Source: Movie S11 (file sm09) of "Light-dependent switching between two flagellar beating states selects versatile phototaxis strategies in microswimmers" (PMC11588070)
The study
The authors combine high-speed imaging and modelling to ask how this single-celled alga, which is pulled by a flagellum at its front end, selects between moving toward weak light and away from strong light.

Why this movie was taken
It belongs to a set in which one cell is held in place by micropipette aspiration while the light is stepped up or down. Here an LED stimulus (low light is about 50 lx in the paper) is turned off (about 0 lx). Bright-field imaging under red observing light, which does not itself cause responses; the red colour is not a fluorescent marker. Cells for this condition were kept dark for 24 h beforehand. Sampled at 200 fps, replayed 10× slower; printed clock 0 to 5 s. Scale bar 20 µm.

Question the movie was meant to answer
Does the beating of the held cell's flagellum change when low light is switched off, and if so how and when?

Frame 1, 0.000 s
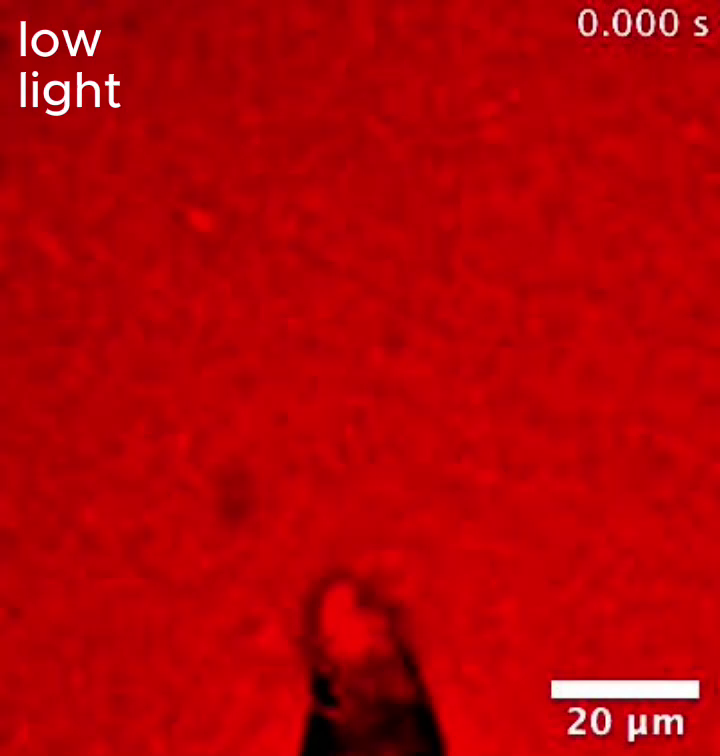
The system is one *Euglena gracilis* cell, gripped by suction so that its flagellum can move but its body cannot swim away. In a free cell, a single long flagellum emerges from a pocket at the front end, the reservoir. It usually trails back along the body in a spinning-lasso beat that pulls the cell forward while the body rolls. A swelling at the flagellar base, the paraflagellar body, holds the blue-light sensor PAC, a photoactivated adenylyl cyclase that makes cAMP. The eyespot beside it is thought to shade this sensor periodically as the cell rolls. In other work, knocking down PACα removed the response to a light increase and left only a weak response to a decrease (PMC13024336), so switching the light off may act partly through another, less understood pathway. Holding the body removes the shading rhythm and tests how the beat itself responds to the intensity step.

The cell is now in low light, with its exposed, pale end protruding from the dark pipette tip. This is presumably the anterior, and the notch beside its apex may mark the reservoir opening. The flagellum cannot be traced with confidence: it is thin, low in contrast and probably beating fast, so this frame alone cannot establish its beat pattern.

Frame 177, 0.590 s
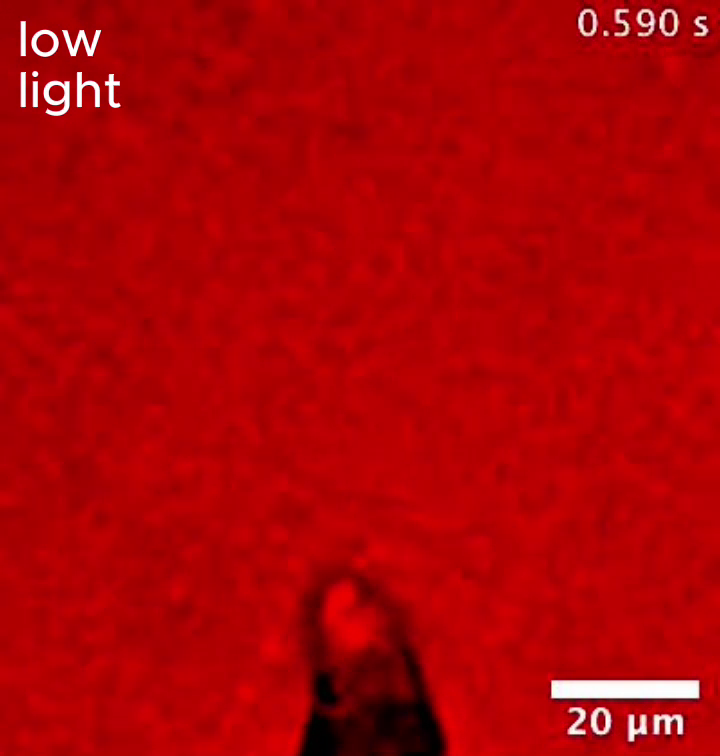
The held cell is still in low light and beats its flagellum steadily at about 31 cycles per second, so that, with the body fixed, the beat pumps water instead of pulling the cell forward. Small particles ahead drift back toward the tip at roughly 50-75 µm/s, faster near the cell, and those beside the notch-side flank move backward and slightly outward. This front-to-back flow fits a flagellum that would pull a free cell forward, although suction could add to it.

Beside the apical notch, a pale mark or short arc returns about every 33 ms while the body stays still. It is probably the base of the flagellum coming into focus as it bends out of the reservoir, which supports this end as the anterior. A second pale mark flickers at the same rate beside the opposite flank, well behind the apex. One flagellum that crosses the body and swings back along its far side would give both, so the cell is probably using the spinning-lasso wrap although its full course cannot be followed. The rate is the simplest reading of views 10 ms apart. No lasting change appears, making this the low-light baseline.

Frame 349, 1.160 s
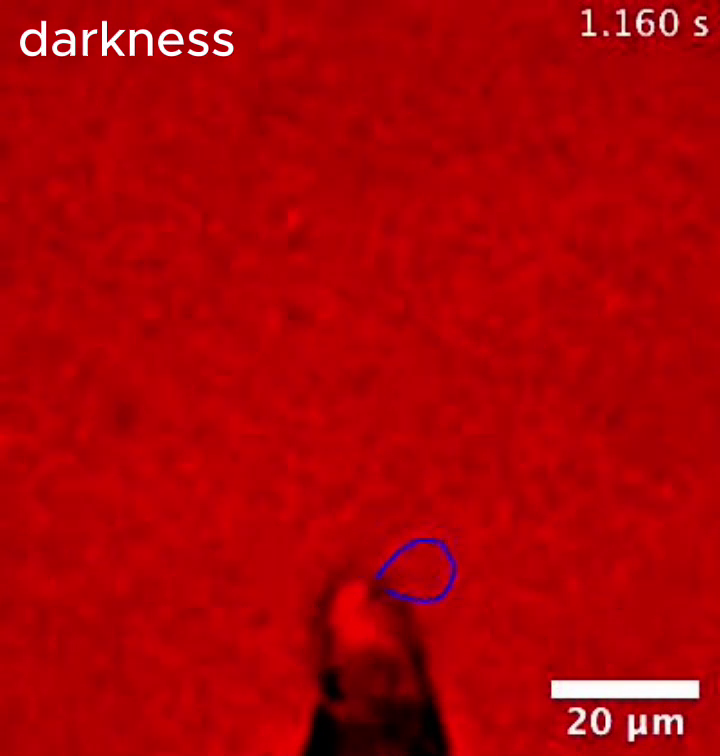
The cell loses the backward wrap of its flagellum within about 0.06 s of lights-off. The lines are the authors' tracings. In low light, all 15 seen from 0.690 to 0.990 s place a loop on the notch side and a second arc beside the opposite flank, as expected if the flagellum crosses the body and swings back along it. The light is labelled off from 1.000 s. The far-flank arc is still drawn at 1.020, 1.030 and 1.050 s, then is missing from 1.060 s on, in all five tracings up to 1.160 s. The notch-side loop existed before the step, so what changes is where the rest of the flagellum goes: it is now held out in that loop, about 12-17 µm sideways.

The flagellum beats about 30 times a second, so the switch takes some two beats, too fast for gene expression. It probably involves second messengers or ions altering dynein-driven bending. In a free cell, a sideways loop would probably turn the cell. Yet a particle ahead still approaches at about 50 µm/s overall, so pulling has not clearly stopped, and five tracings cannot show whether the posture lasts.

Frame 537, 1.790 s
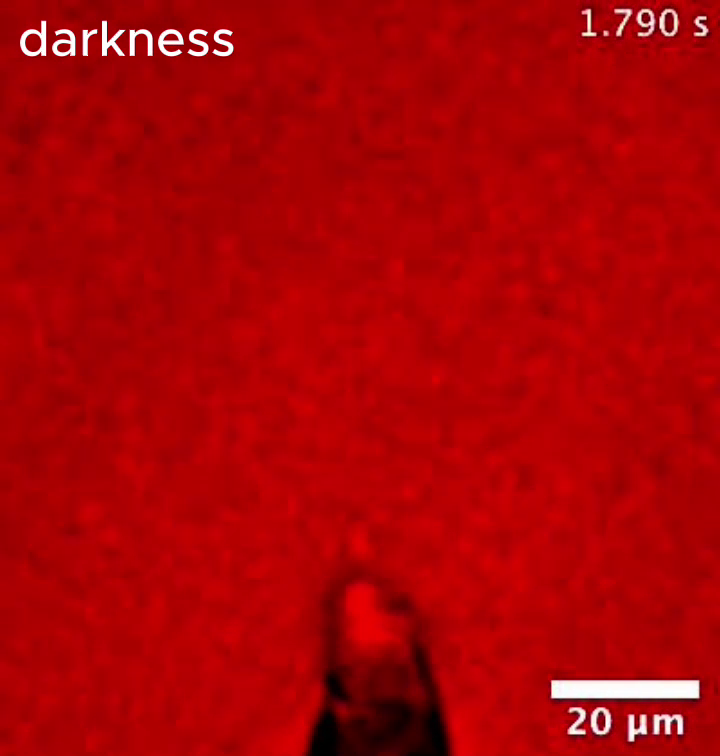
The cell now holds its flagellum as an open notch-side loop and swings it forward over half a second, with one brief return of the wrap. The traced loops start nearly sideways, reaching only about 6 µm ahead of the apex at 1.160 s, and lean forward to about 10 µm by 1.270 s. They then drop back to the side, and at 1.350-1.380 s an arc is again drawn beside the far flank, as in low light. After that the wrap is gone from every tracing up to 1.670 s, and the loop stands mostly ahead, reaching about 16 µm forward at 1.580 s. The switch therefore wavers before it settles, as if signalling after lights-off were still adjusting where dynein-driven bends form and how far they travel; calcium or cyclic nucleotides could do this, but neither is measured.

The water changes too: from about 1.35 s particles ahead largely stop approaching and move sideways toward the notch side at roughly 55 µm/s. A free cell would probably turn. Tracings end at 1.670 s, but a pale spot ahead of the apex returns at 1.680, 1.720, 1.760 and 1.790 s, so it is probably flagellum, still beating.

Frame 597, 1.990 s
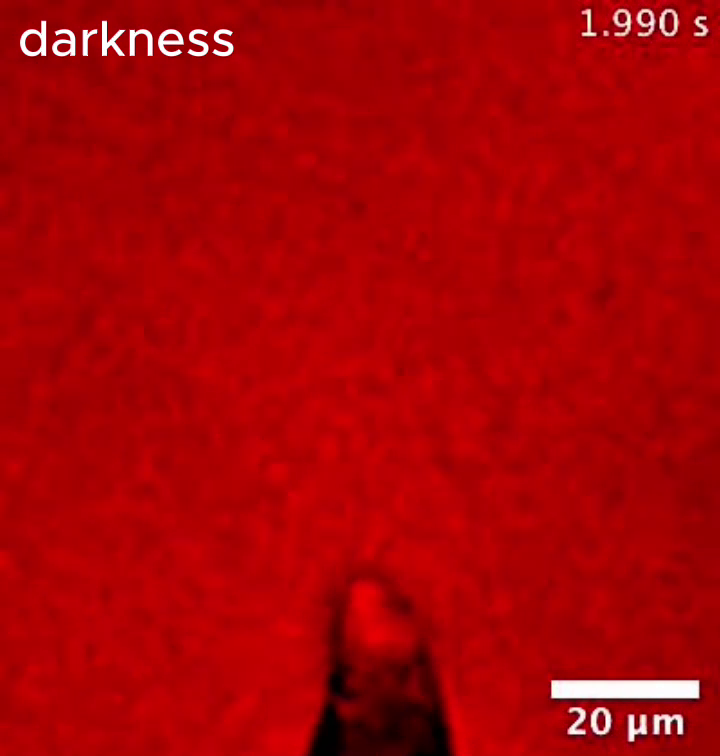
The cell keeps a regular flagellar beat about one second into darkness, probably a little slower than in low light, with the visible part ahead of the apex. A pale mark just beyond the apex returns about every 36 ms, at 1.800, 1.830, 1.860, 1.900, 1.940 and 1.980 s, or roughly 28 times a second against about 31 before the step. Between returns it is a short curved arc opening toward the notch side at 1.820 s and a narrow forward spike at 1.950 s. Debris would not return on such a rhythm, so this is very probably flagellum passing through focus. The flicker beside the far flank that marked the low-light wrap is absent, which supports a lasting forward posture although no tracing confirms it and the distal part cannot be followed.

One speck, about 50 µm from the apex and well off to the notch side, drifts sideways at roughly 35 µm/s without approaching the tip. This fits water now being pushed sideways, though one distant particle could also reflect background flow. Dynein is presumably still driving bends, so darkness appears to have redirected the beat rather than stopped it.

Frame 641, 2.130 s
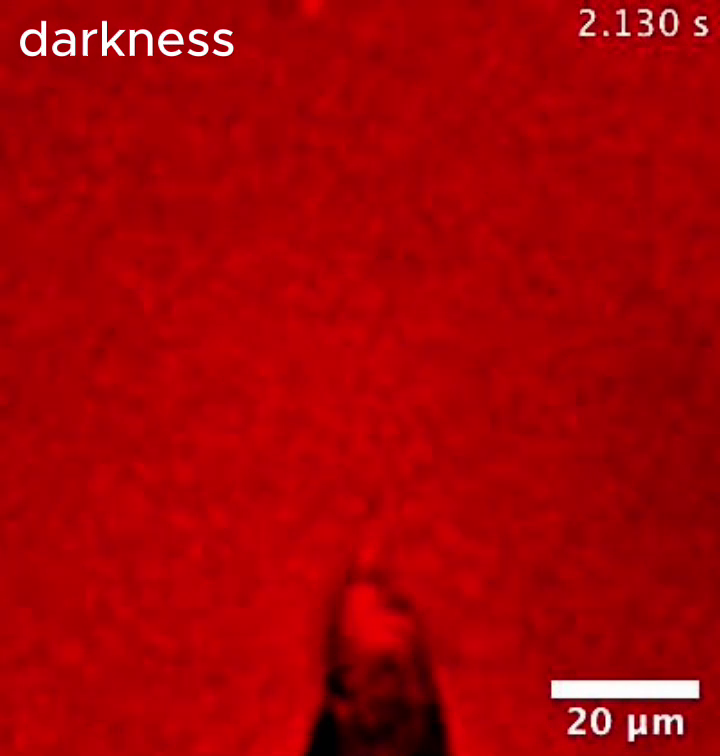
The cell is still beating its flagellum a little over one second into darkness, and the part near the base keeps reaching ahead of the apex instead of visibly folding back along the body. A pale spot just beyond the apex at 2.010 s gives way by 2.040 s to a thin streak slanting forward and toward the notch side for about 9 µm. The spot is back at 2.050, 2.080 and 2.120 s, and a short, nearly straight-ahead spike stands there at 2.130 s. Such a cycle every 35-40 ms in one place, while the body stays still, fits dynein-driven bends moving the flagellum in and out of focus at some 27 beats per second.

This strengthens the earlier reading that darkness redirected the beat without stopping it. Whatever signal holds this state has probably not yet been reset. A backward-trailing flagellum could also bow forward near its base, but no rhythmic flicker appears beside the far flank, where the low-light wrap showed itself. The distal part stays invisible, so the full waveform remains unknown.

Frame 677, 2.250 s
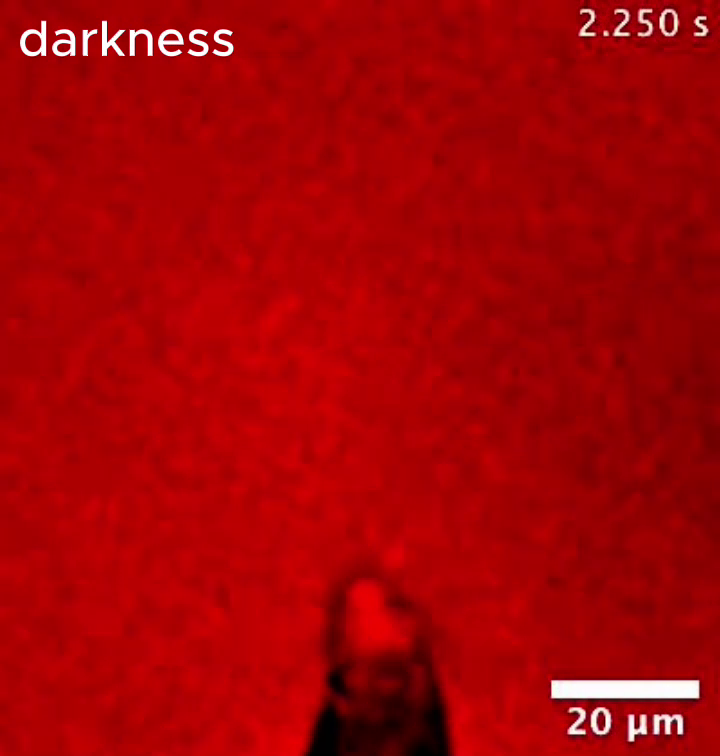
The cell keeps its flagellum beating about 1.2 s into darkness, and the only part that can be followed still bends in front of the apex. A pale mark straight ahead of the tip at 2.150 s is nearly lost at 2.170 s, returns at 2.190 s and is lost again at 2.210 s. It then lies slightly to the side away from the notch at 2.230 s and about 4 µm to the notch side at 2.250 s. The body hardly moves, so these are probably different bends or points of the flagellum coming into focus as dynein drives the beat.

The mark's brief appearance on the far side suggests that the part near the base may sweep across the apex, perhaps in a three-dimensional path, even though the traced loops lay on the notch side. The on-off pattern repeats about every 38 ms, near 26 beats per second, so the beat seems slower than the roughly 31 of low light. With the distal part unseen, neither recovery of the low-light beat nor a further switch is evident.

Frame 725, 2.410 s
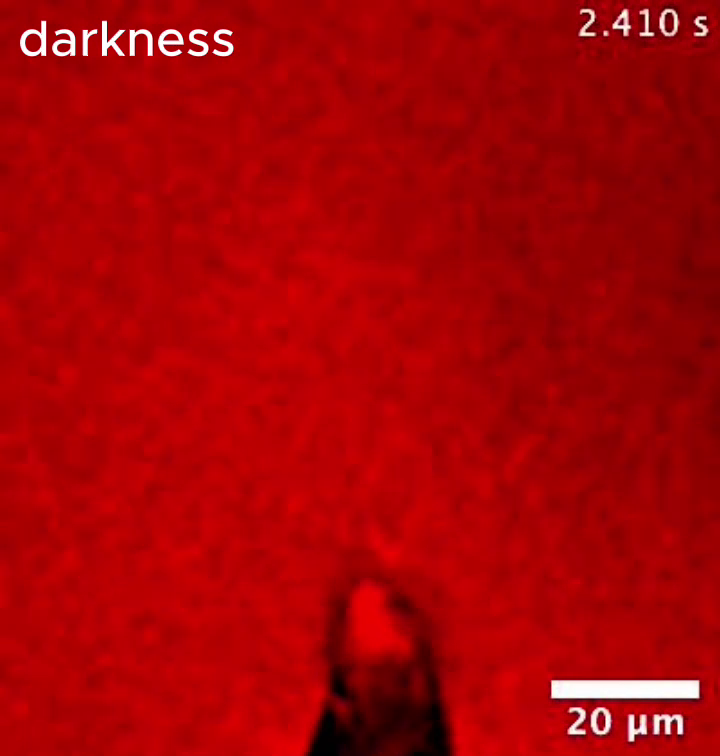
The cell is still driving its flagellum about 1.4 s into darkness, and the part near the base now appears to sweep from one side of the apex to the other. From the notch side at 2.250 s, the visible segment shrinks to a mark at the apex by 2.280 s. By 2.310 s it is a thin, forward-pointing streak about 6 µm long on the side away from the notch. It then becomes faint, shows on the far side again at 2.390 s, and at 2.410 s slants across the front of the apex.

These repeated far-side positions support a dark posture that is not strictly one-sided near the base. Dynein-driven bends probably carry the base around a three-dimensional path, in and out of focus. If so, sideways forces might partly cancel over a cycle, and a free cell might turn less than a fixed loop would imply. A returning spinning-lasso beat could look similar near its base, but the far flank still lacks the rhythmic flicker that accompanied the wrap in low light, so recovery is unlikely here even though the distal flagellum stays invisible.

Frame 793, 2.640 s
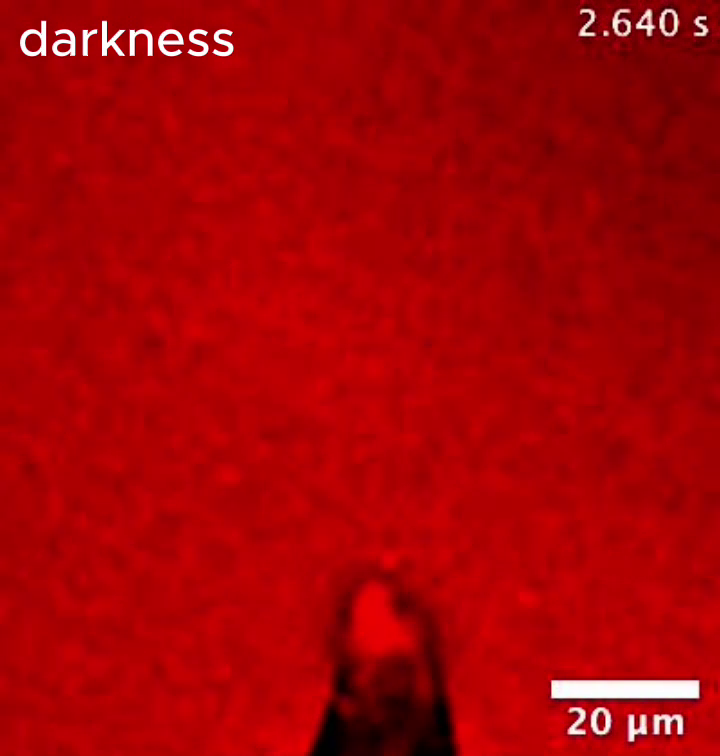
The cell shows no new flagellar response between about 1.4 and 1.6 s into darkness: it keeps beating ahead of the apex at about 25 cycles per second. The segment near its base is hard to see in some views from 2.450 to 2.530 s, yet it returns as a streak at 2.470 s and as a mark at 2.510, 2.550 and 2.590 s, about every 40 ms, so the fading is not a pause. The mark lies slightly to the notch side at 2.600 and 2.640 s, about 3-4 µm from the tip. Dynein-driven bends are probably carrying it through focus, in keeping with a sweep across the apex, at a rate lower than the roughly 31 per second of low light.

At 2.640 s another pale spot lies about 20 µm from the apex on the notch side. It could be a piece of the distal flagellum crossing focus or a drifting particle. Nothing joins it to the apex, so it does not establish a wide sideways loop. The far flank shows no sign of the returning wrap, so the dark state of the beat probably persists.

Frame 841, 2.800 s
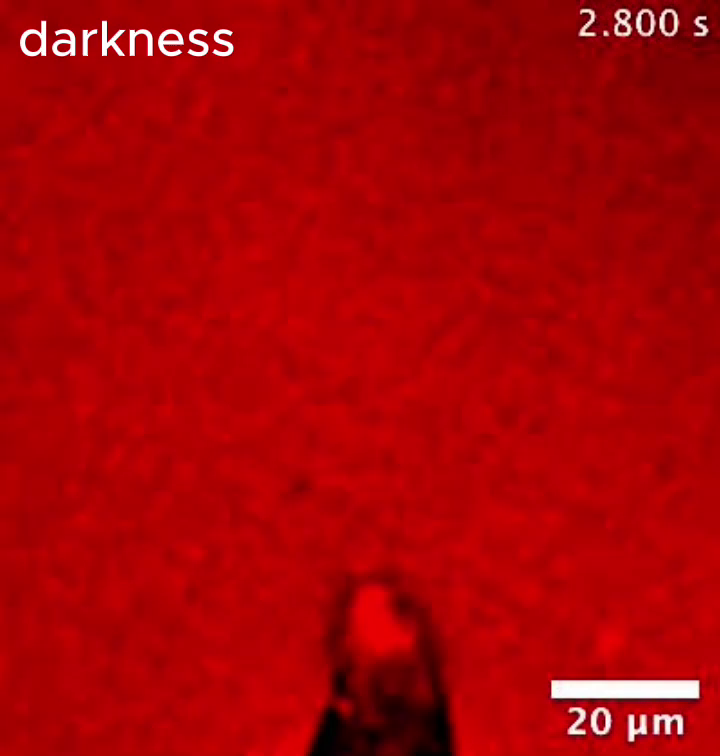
The cell is clearly beating its flagellum about 1.7 s into darkness, and the traceable part sweeps across the front of the apex. It lies about 4 µm to the notch side at 2.690 s, crosses to the far side by 2.720 s, stands as a short streak about 4 µm to that side at 2.750 s, and is nearly straight ahead at 2.770 s before disappearing. This strengthens the idea of a beat whose basal part works on both sides of the apex.

The water it moves now crosses the front of the cell. A particle about 14 µm ahead, on the far side, drifts toward the notch side at about 65 µm/s and only slowly backward, and one about 33 µm ahead goes the same way. In low light, particles ahead came mostly straight back to the tip. Suction should not have changed, so dynein-driven bending has probably turned the pumping from front-to-back to sideways, and a free cell would probably be pushed toward the other side.

The spot on the notch side at 2.640 s was probably a particle, since a similar spot lingers farther out. No wrap along the far flank is evident.

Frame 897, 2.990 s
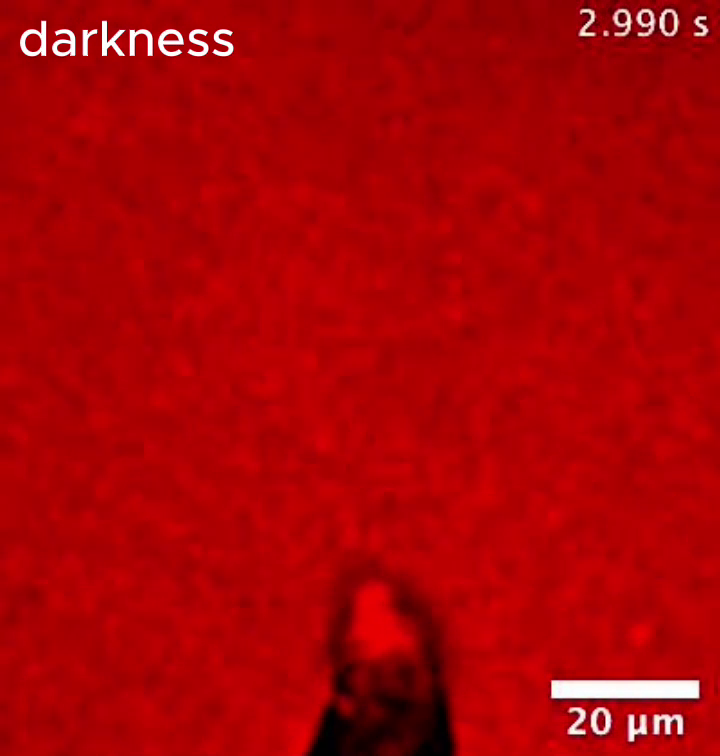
The cell keeps beating its flagellum nearly 2 s into darkness, at about 25 cycles per second, and the part near the base still works ahead of the apex on both sides. At 2.830 s a stretch about 7 µm long points forward on the side away from the notch, reaching some 12 µm ahead. It is lost at 2.860 s. By 2.890 s a mark lies slightly to the notch side, and between 2.920 and 2.960 s it shifts about 3-4 µm to the far side, fading by 2.990 s. Dynein-driven bends are probably still carrying the segment through focus, which supports the two-sided dark beat.

The surrounding water keeps moving sideways: a particle about 30 µm ahead travels across the front toward the notch side, and slightly toward the cell, at roughly 100 µm/s, while the spot off the notch side drifts outward at about 30 µm/s, confirming that it is a particle. Suction alone would not push it outward, so flagellar pumping probably contributes, in a sideways direction that the low-light beat did not show. No recovery of the low-light waveform is evident.

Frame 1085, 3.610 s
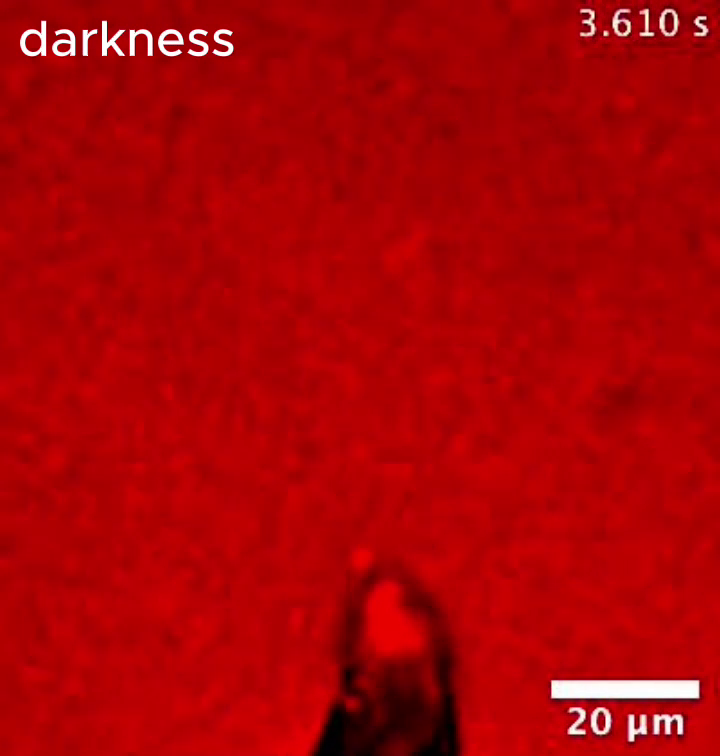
The cell keeps beating its flagellum more than 2.5 s into darkness, at about 25-26 cycles per second, and the part near the base still crosses the front of the apex. At 3.090 s a thin stretch slants ahead and toward the notch side for about 6 µm. By 3.200 s only a spot remains ahead of the tip, and at 3.300 s it lies about 3 µm to the far side. It is faint at 3.400 and 3.510 s, then clear again on the far side at 3.610 s. The faint views are phases of a regular cycle, with the mark returning about every 40 ms, so the altered beat goes on unbroken and its signalling has probably not been reset.

At 3.610 s a second pale mark lies about 6 µm beside the far flank. It may be flagellum bending backward, but it is seen once, without the steady flicker that marked the low-light wrap, and could be a particle.

On the notch side, a dark particle moves outward at about 50-60 µm/s, almost straight sideways. That is hard to attribute to suction and fits water still being pushed toward the notch side, though background flow may contribute.

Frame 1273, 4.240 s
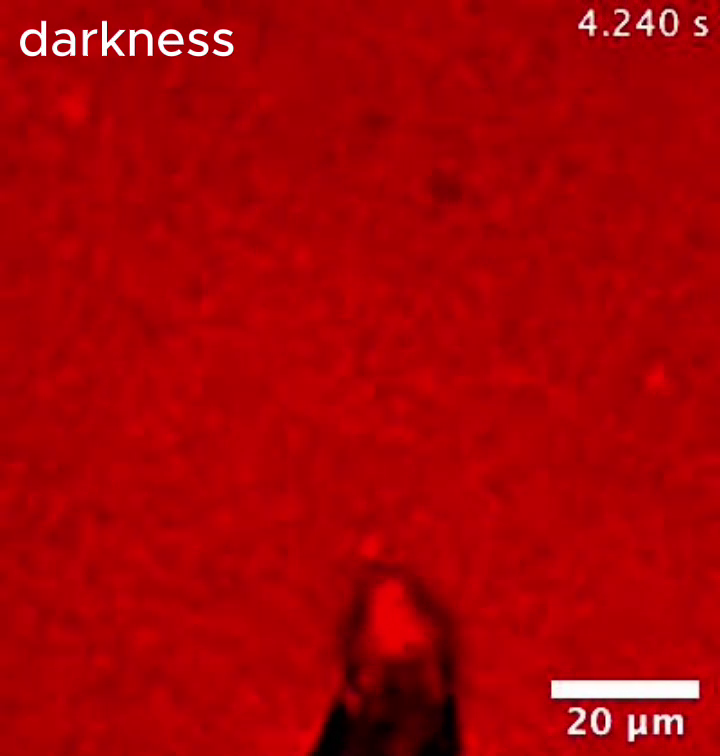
The cell is still beating its flagellum more than 3 s into darkness, and for a moment near 4.0-4.1 s it probably swings it back toward the body again. The segment near the base is a short forward streak at 3.820 s, and the mark returns about every 40 ms. From about 3.95 s it comes faster, near 29 times a second, and fine arcs curve from the apex over the notch side at 3.970, 4.040 and 4.070 s. Pale marks appear beside the far flank at 4.000 and 4.070 s, two beats apart, where the low-light wrap flickered, and beside the notch-side flank at 4.110 and 4.140 s. Particles usually persist over neighbouring views, so a brief, partial return of the wrap is the likelier reading, though with low confidence. By 4.240 s the mark is again about 3 µm to the far side of the apex.

Dynein is therefore still driving bends, and the dark state may not be perfectly stable. About 60 µm ahead, a dark particle moves away from the cell at 30-45 µm/s, then slows. This is not the approach seen in low light, but so far away it may reflect background flow.

